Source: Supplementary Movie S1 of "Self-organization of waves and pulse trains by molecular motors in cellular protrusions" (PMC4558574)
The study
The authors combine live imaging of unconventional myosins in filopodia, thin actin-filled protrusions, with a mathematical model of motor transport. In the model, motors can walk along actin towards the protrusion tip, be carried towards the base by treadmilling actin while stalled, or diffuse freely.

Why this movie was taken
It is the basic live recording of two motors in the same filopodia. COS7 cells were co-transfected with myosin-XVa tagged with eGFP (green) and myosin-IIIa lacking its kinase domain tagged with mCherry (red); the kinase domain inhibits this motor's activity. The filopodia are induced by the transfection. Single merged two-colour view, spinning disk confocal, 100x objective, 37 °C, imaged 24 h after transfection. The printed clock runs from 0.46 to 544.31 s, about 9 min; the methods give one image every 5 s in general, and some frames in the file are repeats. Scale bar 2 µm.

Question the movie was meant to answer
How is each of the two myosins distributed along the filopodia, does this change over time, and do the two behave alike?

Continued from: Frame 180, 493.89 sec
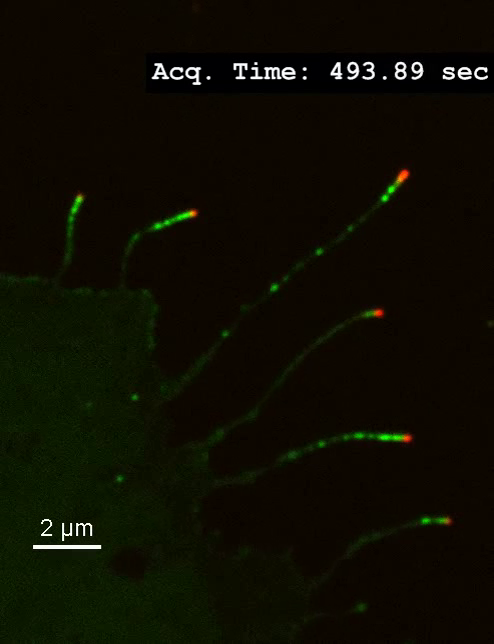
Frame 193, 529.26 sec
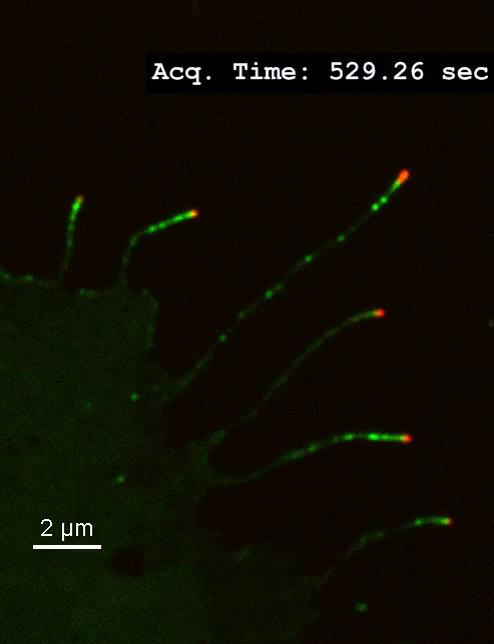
In the longest filopodium, rearward flow carries both released myosin-XVa batches away together, while more myosin-XVa extends from the tip behind them. The paired beads slide about 0.37–0.4 µm baseward in 35 s while keeping their 0.3 µm spacing, and the next two puncta match them at about 10–11 nm/s. Such coordinated motion fits stalled motors gripping one bundle. Because the tip holds still, actin addition there probably balances the flow.

The space opening behind the myosin-IIIa cap fills with a myosin-XVa streak, so although I said loss was outpacing resupply, the tip has not run out. The speed gradient persists: the mid-shaft punctum covers about 0.25 µm and the one nearest the base only 0.15 µm.

In the lowest filopodium, the rear cluster moves about 0.2 µm and dims as myosin-XVa spreads through the gap to its stationary cap. This probably combines resupply with partial dispersal, though defocus could contribute. Myosin-IIIa stays at all six tips.

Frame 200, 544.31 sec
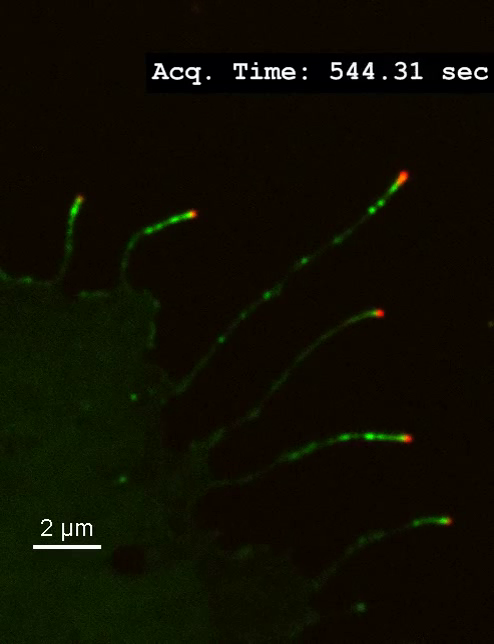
The longest filopodium's conveyor keeps running to the end of the movie. Its paired myosin-XVa beads slide about 0.12 µm baseward in 15 s with their spacing kept, and the next two puncta about 0.15–0.17 µm, roughly 8–11 nm/s. The tip retreats by no more than about 0.05 µm, so actin addition probably still offsets most of the flow. The streak behind the myosin-IIIa cap also stretches rearward, probably as motors feed into it. Mid-shaft and basal puncta cover only 0.06–0.09 µm, so the speed gradient persists. Elsewhere, resolvable clusters move about 0.08–0.13 µm behind nearly still tips.

Over nine minutes, the two motors have behaved differently in the same protrusions. Myosin-IIIa stays capped at the tips, probably because walking or retention outweighs rearward flow, though individual motors may exchange unseen. Myosin-XVa repeatedly forms clusters that leave the tip at speeds fitting stalled motors on treadmilling actin. Its resupply, by walking or diffusion, remains inferred, as does the unlabelled actin's flow.

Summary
Each filopodium probably works as a treadmill: actin adds at the tip while the bundle flows toward the cell body. Actin is unlabelled, so the moving myosin-XVa clusters are the evidence for flow. In the longest filopodium, one bright mid-shaft punctum travels about 3 µm baseward over 544 s, averaging 5–6 nm/s, while the tip retreats only about 0.3 µm. Actin addition therefore probably offsets most of the flow. Distal puncta move faster and less steadily, surging to 15–17 nm/s around 190–212 s, easing to about 6 by 397 s and rising to about 12 by 494 s. Myosin-XVa batches separate from this tip at about 201 s, about 433 s and between 464 and 494 s, and the depleted cap refills gradually from about 217 to 263 s. The next longest filopodium runs faster: from about 102 s its clusters move together at 11–17 nm/s, then at 20–25 nm/s as they near the base around 237–290 s. The filopodium with the longest myosin-XVa zone shortens by about 0.7 µm overall. Speed changes do not coincide between neighbours. Myosin-IIIa stays capped on all six tips.

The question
The two motors share the tip but do not behave alike. Myosin-IIIa forms a compact, persistent cap with little detectable along the shaft. Myosin-XVa overlaps that cap variably, trails behind it and forms shaft puncta that drift baseward. The first and last frames show the stable difference; 163.64, 263.00 and 422.87 s show clusters moving and tip content changing. The movie answers distribution and change over time clearly, for one cell with overexpressed motors. It answers mechanism only partly: joint motion fits stalled motors on treadmilling actin, but outward walking, diffusion and actin flow are not seen directly, and no full-length myosin-IIIa is compared.

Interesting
First, cluster speed depends on the filopodium and on the position along it. In the longest one, distal puncta often outrun those nearer the base, especially during fast flow; in the next longest one, clusters speed up toward the base while keeping nearly constant spacing. The bundles may bend, slide internally or lose filaments, or proximal motors may slip. I am fairly sure of the differences but unsure of their cause, because tilt could distort apparent paths. Photoactivated actin marks with fast z-stacks would separate these options.

Second, myosin-XVa leaves the tip in batches, although the one clear refilling is gradual. Crowding or cooperative stalling might gather motors until they enter the flow. I am confident of the clusters, less so of a threshold. Tracking tip intensity against release at several expression levels, with sparse single-molecule labelling, would test it.

Third, one myosin-XVa punctum stays recognisable for nine minutes despite a temporary blur. Its motors may be tightly bound or aggregated, or may exchange while the cluster persists. I am moderately sure of its identity. Bleaching single puncta would measure exchange, and motor-dead or tail mutants would test what holds them.

